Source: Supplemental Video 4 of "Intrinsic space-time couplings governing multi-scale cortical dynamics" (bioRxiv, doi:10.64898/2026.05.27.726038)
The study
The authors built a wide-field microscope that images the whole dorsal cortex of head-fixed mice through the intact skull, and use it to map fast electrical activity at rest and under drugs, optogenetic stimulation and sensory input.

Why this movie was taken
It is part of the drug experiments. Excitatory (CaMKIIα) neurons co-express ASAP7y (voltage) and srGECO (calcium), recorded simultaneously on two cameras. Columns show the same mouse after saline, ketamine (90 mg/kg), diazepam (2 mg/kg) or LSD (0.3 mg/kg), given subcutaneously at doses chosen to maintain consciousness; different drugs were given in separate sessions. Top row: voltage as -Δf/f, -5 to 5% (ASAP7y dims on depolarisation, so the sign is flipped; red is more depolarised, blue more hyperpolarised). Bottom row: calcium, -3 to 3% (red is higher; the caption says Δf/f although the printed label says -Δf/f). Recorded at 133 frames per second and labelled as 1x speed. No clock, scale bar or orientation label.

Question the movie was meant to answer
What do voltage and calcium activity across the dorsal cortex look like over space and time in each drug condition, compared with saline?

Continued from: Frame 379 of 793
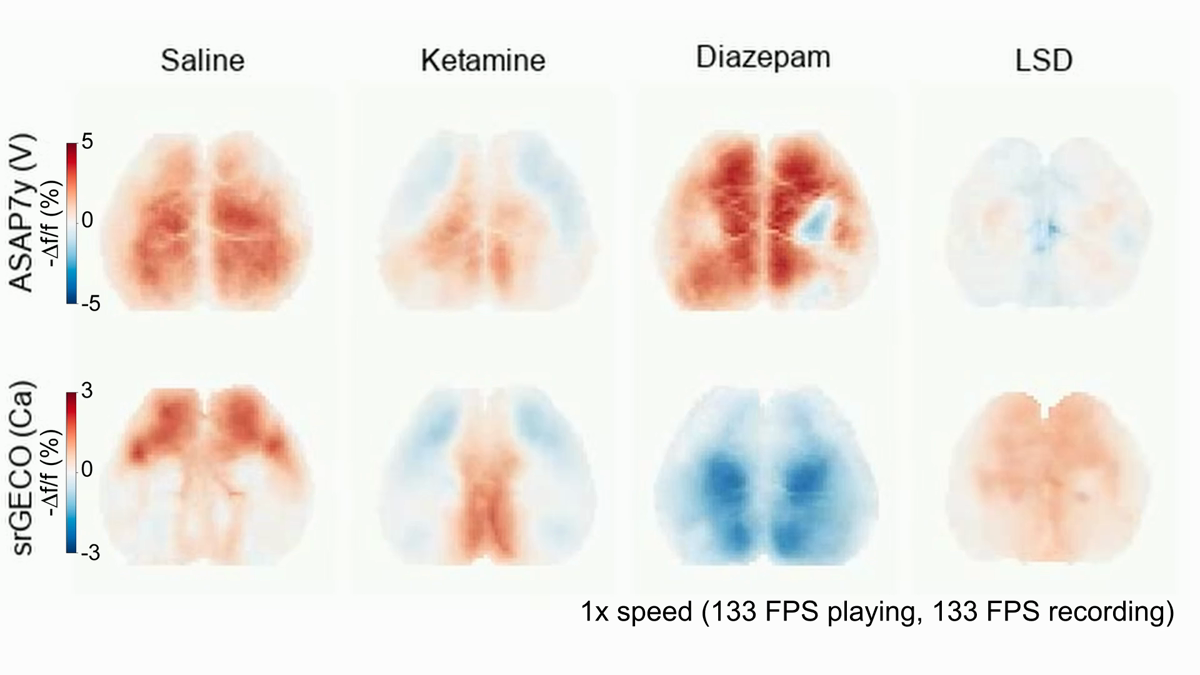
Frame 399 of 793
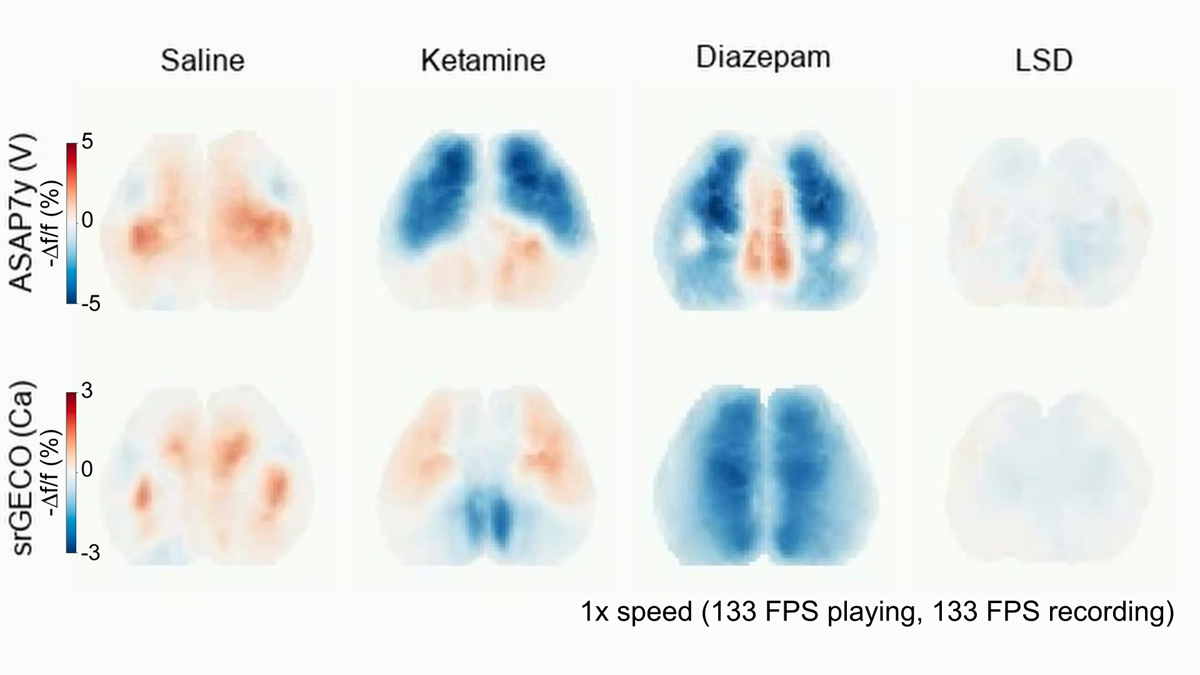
After diazepam, excitatory neurons complete another up-to-down cycle in about 0.8 s. The hyperpolarised patch becomes part of a strongly depolarised central focus within about 0.1 s, favouring a laggard area over a fixed artefact. Calcium rises with this up state, then falls as hyperpolarisation starts medially and posteriorly and engulfs both hemispheres for about 0.2 s. Retrosplenial cortex depolarises first on exit, while calcium remains low there; earlier exits led frontolaterally, so no single area seems to restart the sheet.

After ketamine, frontolateral cortex depolarises twice against hyperpolarised retrosplenial cortex, with broad depolarisation between. Frontal calcium stays low after the first bout but peaks with the second, longer one, perhaps because only that recruits enough spiking. Frontal neurons then hyperpolarise deeply while some calcium persists.

After saline, a brief frontolateral trough shifts within about 0.1 s to sensorimotor cortex, with calcium falling too, then gives way to paired lateral depolarisation. Calcium rises there and in frontomedial patches, probably reflecting somatosensory–motor coupling.

After LSD, calcium gathers into paired central foci whose stronger side switches, then fades; voltage changes remain weak.

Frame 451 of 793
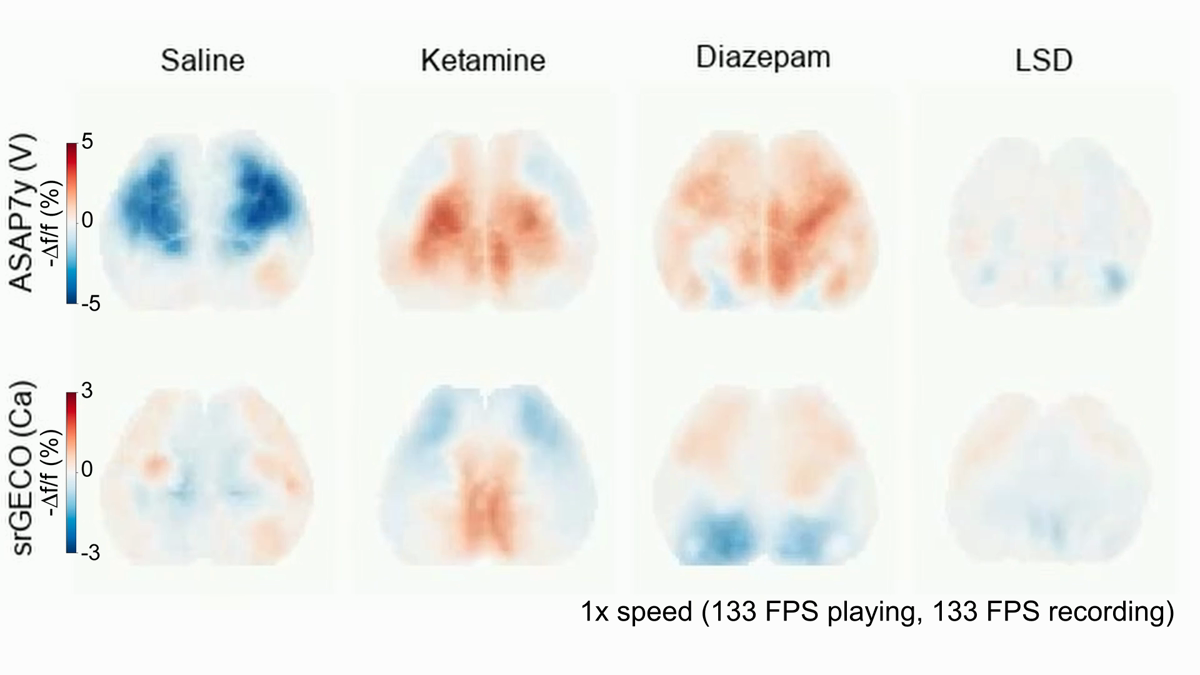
After ketamine, excitatory neurons keep reversing along the front-back axis, with frontal bursts about 0.6 to 0.9 s apart. A frontal trough gives way to a first burst, and frontal cortex then hyperpolarises while retrosplenial cortex depolarises. After a deep posteromedial trough, posterior cortex depolarises, and frontolateral cortex follows while retrosplenial cortex has already reversed. Calcium joins each up state, in the last burst peaking farther forward than voltage, probably reflecting heavier frontal spiking. The final central and retrosplenial depolarisation builds over about 0.1 s, with posterior calcium following.

After diazepam, frontal-central cortex depolarises against hyperpolarised visual cortex. The polarity then reverses into a trough lasting about 0.5 s, the longest so far, which spares paired posterolateral, probably visual, spots that keep their calcium. It ends on the frontolateral rim, and within about 0.1 s the whole sheet is strongly depolarised, with calcium recovering last. Brief regional troughs follow, one again leaving a one-sided central patch behind.

After saline, two sensorimotor troughs about 0.4 s apart are separated by frontal depolarisation; frontal calcium falls about 0.1 s after the first, so spiking probably dropped too.

After LSD, two broad depolarisations about 1.1 s apart precede raised calcium; their opposite raw fluorescence changes favour neural activity over my blood-volume explanation here.

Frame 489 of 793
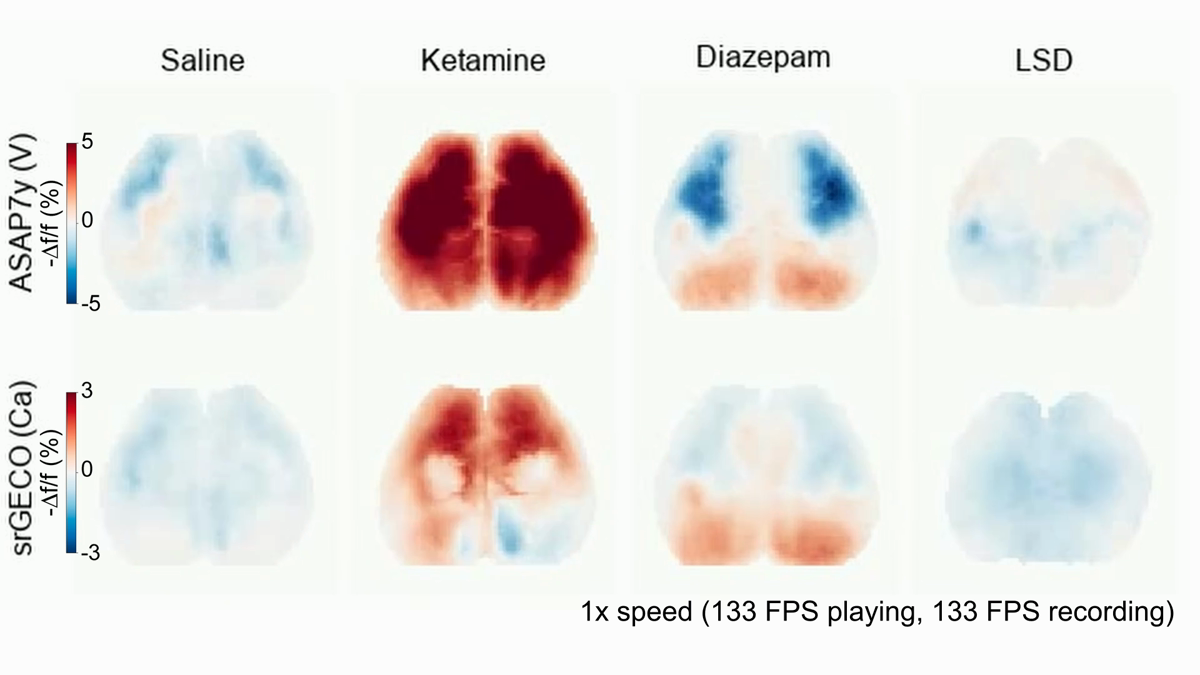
After ketamine, excitatory neurons cycle in a growing front-back rhythm. Posteromedial cortex depolarises about every 0.5 to 0.6 s, and retrosplenial calcium rises with it, usually before or while frontolateral cortex is hyperpolarised. In the last cycle, strong depolarisation spares the frontolateral rim; about 0.2 s later the rim alone is depolarised past the scale and the rest is deeply hyperpolarised. Calcium moves likewise from midline to frontolateral cortex, supporting a recruiting wave with spiking. Both then hyperpolarise broadly for about 0.2 s before depolarisation engulfs both hemispheres within another 0.1 s, the strongest so far. Paired central foci show little calcium at that instant, as expected if their calcium lags by about 0.1 s.

After diazepam, a frontolateral trough widens within about 0.1 s to both hemispheres, past the scale, and calcium falls deeply with it. The sheet rebounds within a further 0.1 s. A partial central and posterior trough then gives way to frontal hyperpolarisation with posterior voltage and calcium raised.

After saline, a second deep frontal and sensorimotor trough clears into broad depolarisation; calcium falls strongly with this one, supporting lost spiking. After LSD, weak broad depolarisation and calcium rise together, then calcium falls widely.

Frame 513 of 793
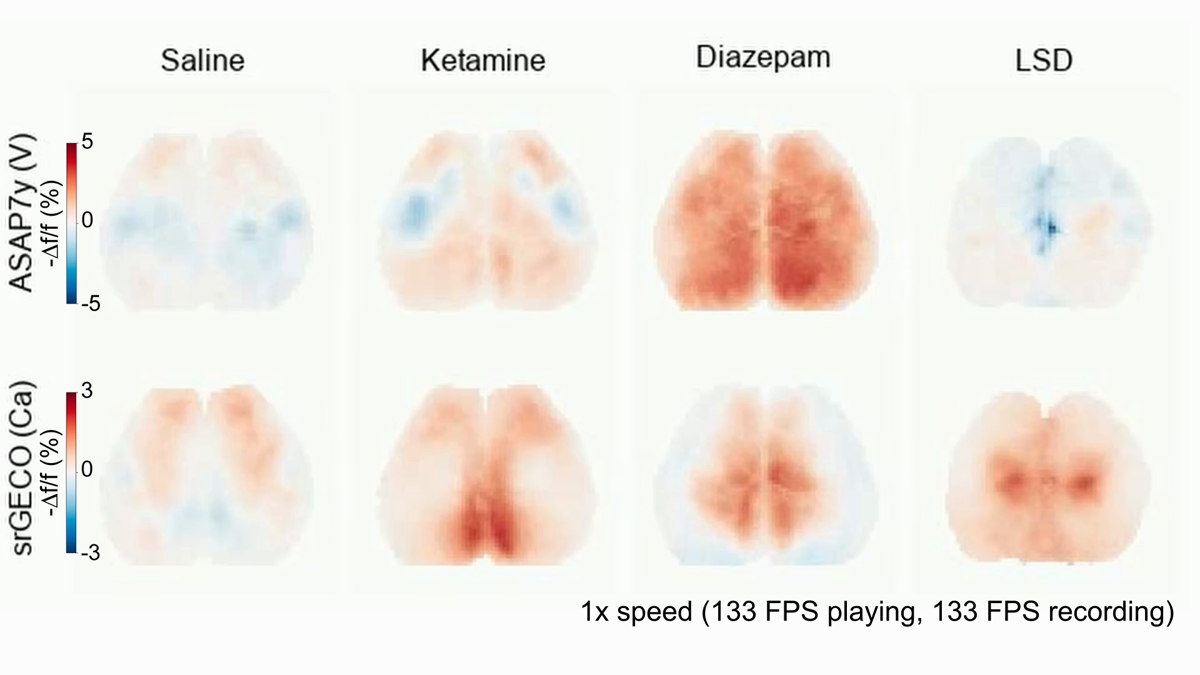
After diazepam, excitatory neurons that hyperpolarise first also recover first. Frontal-central and posterior cortex trade polarity, then paired central foci hyperpolarise and, within about 0.2 s, almost the whole sheet drops past the scale. Those foci are back near baseline while their surroundings remain hyperpolarised and calcium is lowest. Depolarisation then engulfs the cortex and calcium recovers around them, suggesting that they lead a local cycle in both directions.

After saline, lateral, probably somatosensory, and smaller frontal spots likewise lead, losing voltage and calcium first. Frontal and sensorimotor cortex then plunges twice, about 0.2 s apart, with a strong frontal rebound between, and lateral calcium rises before frontal calcium. This sequencing needs no drug.

After ketamine, the extreme depolarisation collapses within about 0.1 s. Calcium peaks just after, now including the central foci, so their earlier pallor was lag rather than absent spiking. A broad trough follows; depolarisation then moves from retrosplenial to frontolateral cortex over about 0.25 s, with calcium again trailing.

After LSD, weak depolarisation precedes broad calcium, which concentrates in paired central foci as voltage fades; a vessel-like midline voltage dip with raised calcium means some contamination too.

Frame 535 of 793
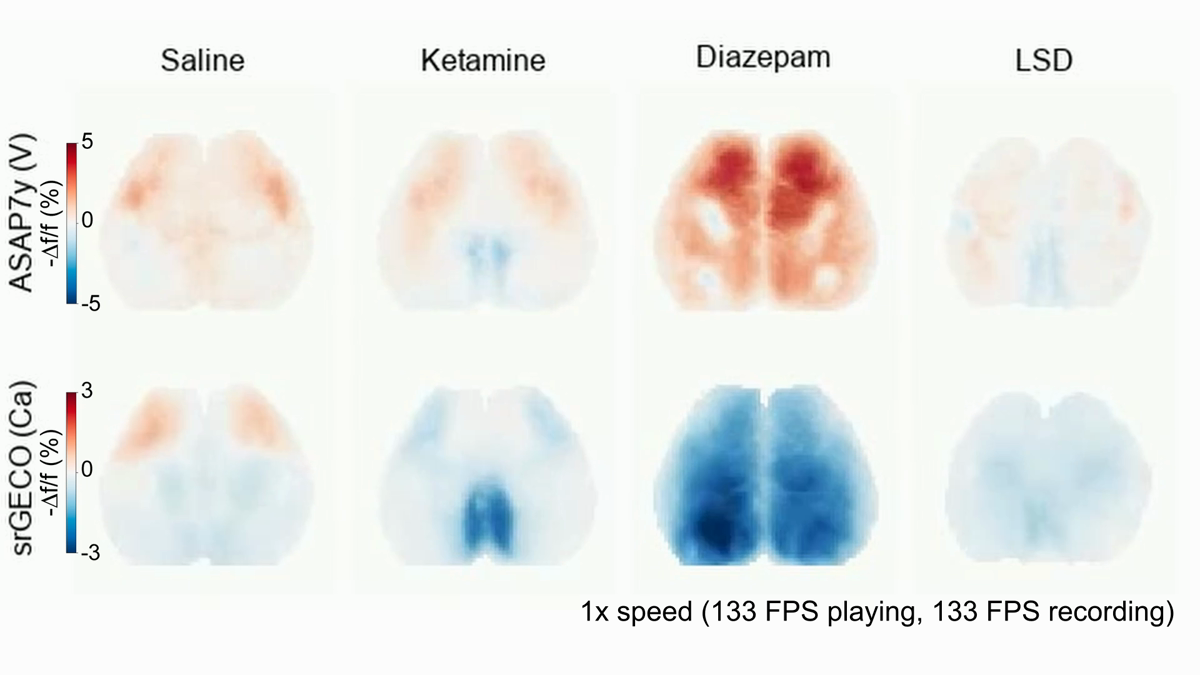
After diazepam, the excitatory neurons that hyperpolarise last now also recover last. Retrosplenial and visual hyperpolarisation gives way to broad depolarisation; frontolateral and posterior cortex then hyperpolarise around paired central foci that stay depolarised. Within about 0.1 s the whole sheet drops past the scale. As strong frontal depolarisation returns, about 0.2 s later, spots at or near those foci are only at baseline, while calcium is lowest posteriorly. The first-in, first-out idea survives, but I was too specific: these foci do not consistently lead. Each area may carry its own quiet period, on top of a shared loss of drive.

After ketamine, the front-back rhythm completes a weaker cycle in about 0.8 s; retrosplenial calcium trails voltage by roughly 0.1 s.

After saline, frontolateral cortex goes through two brief troughs about 0.3 s apart, each with a rebound, and calcium follows the second both ways. A one-sided lateral spot depolarises early, with a small calcium rise.

After LSD, weak broad hyperpolarisation precedes a widespread calcium fall.

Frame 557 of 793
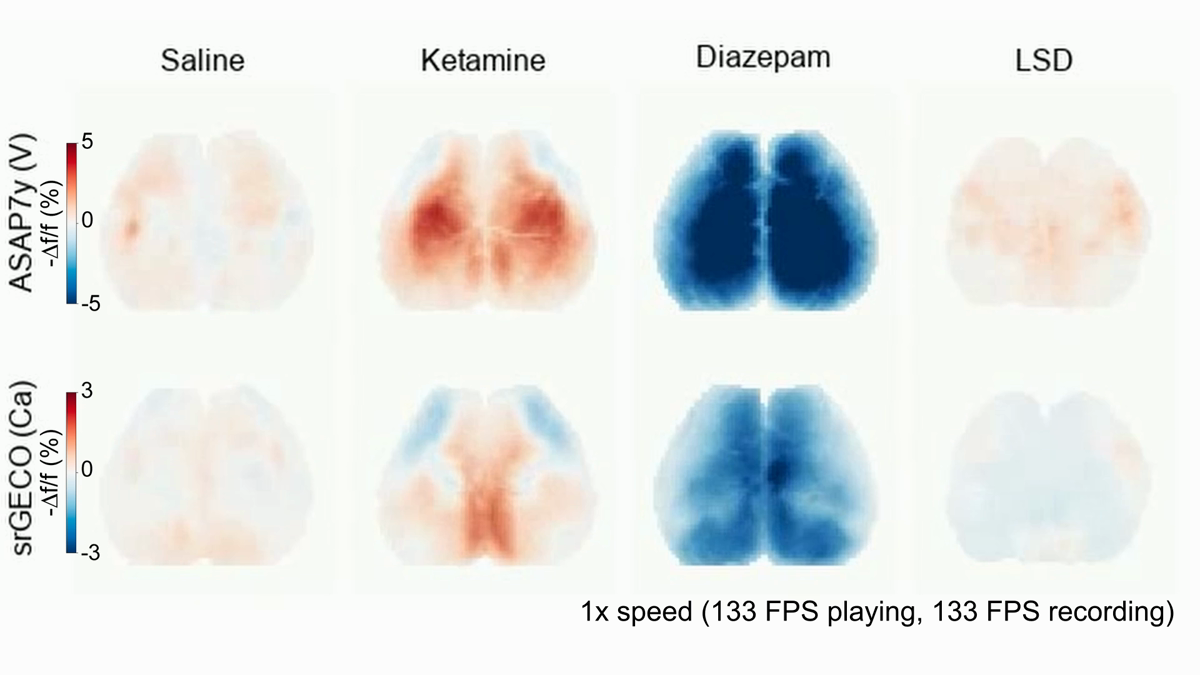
After diazepam, excitatory neurons run another full up state, lasting about 0.7 s, before the whole sheet hyperpolarises again. Voltage evens out across the cortex, and posterior calcium swings within about 0.2 s from its lowest level to the strongest rise in the sheet, so the areas last to recover calcium now overshoot, probably through synchronised rebound spiking. Depolarisation then thins, frontolateral cortex hyperpolarises while posteromedial voltage and calcium stay raised, and about 0.2 s later both hemispheres drop past the scale with calcium low. This trough does spread from the front, as some earlier ones did.

After ketamine, a strong frontal and central depolarisation raises calcium widely. Hyperpolarisation then starts frontolaterally, joins retrosplenial cortex, and reaches paired central foci last, as retrosplenial cortex is already recovering. Those foci depolarise strongly about 0.2 s later. Calcium has risen along the midline but not yet in them, as expected if it trails voltage by about 0.1 s.

After saline, activity settles near baseline. After LSD, brief weak depolarisations leave calcium slightly low, so coupling is loose.

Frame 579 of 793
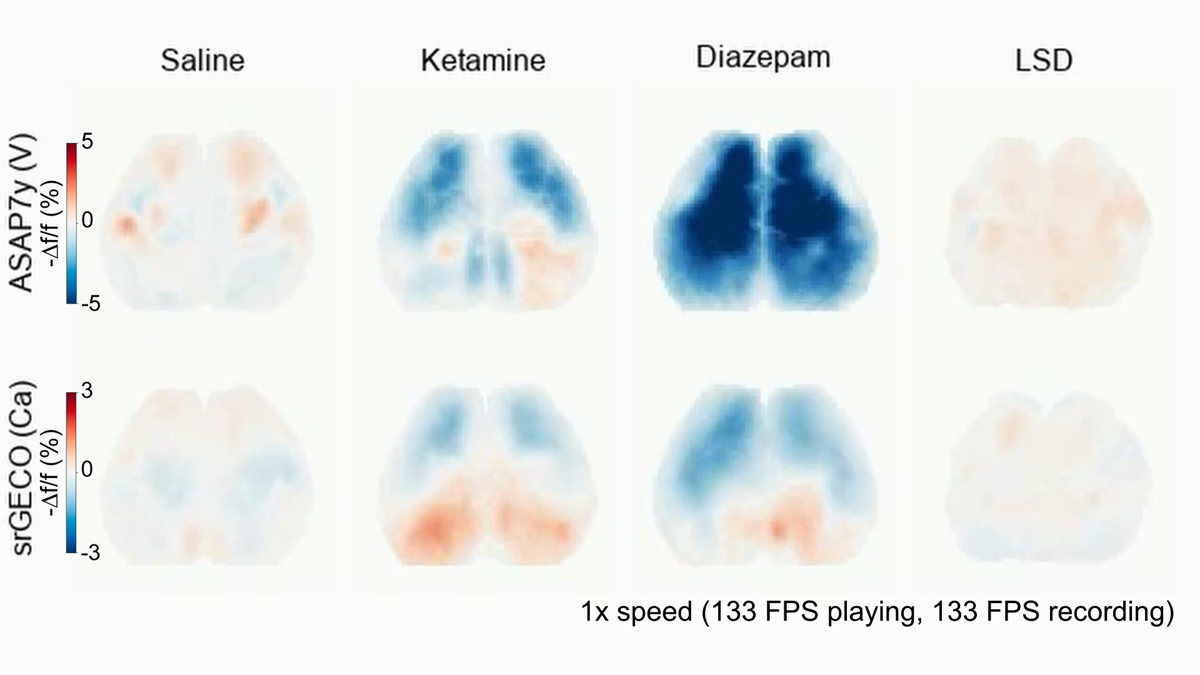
After diazepam, excitatory neurons nearly replay their last up-down cycle, about 0.9 s later. Voltage rebounds frontally while visual calcium is lowest; that calcium then surges, and frontolateral cortex hyperpolarises while posterior cortex stays active. Paired central foci depolarise most just before the collapse, then join the deep frontal-central trough. Posterior cortex falls less, and its calcium is still raised. This near-repeat suggests that the network tends to reuse one recovery order, perhaps because areas that fall late recover late.

After ketamine, depolarisation moves from the central foci to the frontolateral rim as posteromedial cortex hyperpolarises. Calcium at the foci peaks about 0.1 s after their voltage, so they do spike. About 0.4 s later frontal cortex depolarises strongly, and activity runs backward through the central foci into posterior cortex over about 0.2 s, with visual calcium following. The wave can therefore reverse.

After saline, a frontal and retrosplenial trough appears and clears within about 0.2 s; frontal calcium falls with it. After LSD, calcium rises broadly after weak depolarisation, then dips alongside weak hyperpolarisation.

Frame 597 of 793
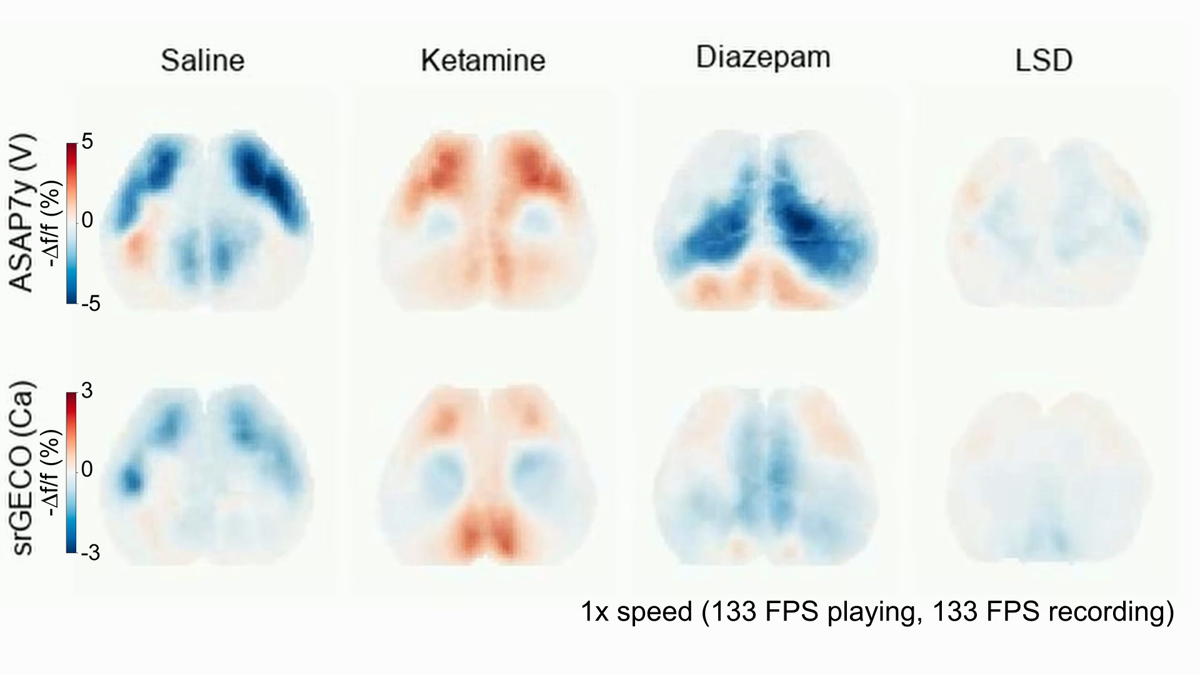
After diazepam, excitatory neurons start another front-first recovery but do not repeat the full cycle. Frontolateral cortex recovers within about 0.1 s while medial and posterior cortex stays hyperpolarised; broad depolarisation follows, with visual calcium lowest. This time visual neurons hyperpolarise again without a strong calcium surge, then depolarise as central and retrosplenial cortex falls. The reused order I proposed thus covers entry into the up state better than exit, perhaps because visual cortex follows its own timing.

After ketamine, lateral spots lead paired sensorimotor foci, which depolarise past the scale and weaken within about 0.1 s. Calcium there starts deeply low and climbs in that time to modestly above baseline, so the small peak need not mean little spiking. Retrosplenial depolarisation follows, its calcium trailing by about 0.1 s; frontal cortex depolarises next, skipping those foci.

After saline, a one-sided lateral spot loses voltage and calcium about 0.3 s before a deep frontolateral trough, again suggesting a lead. After LSD, calcium gathers in paired central foci after weak depolarisation, and posteromedial hyperpolarisation precedes a matching calcium dip.

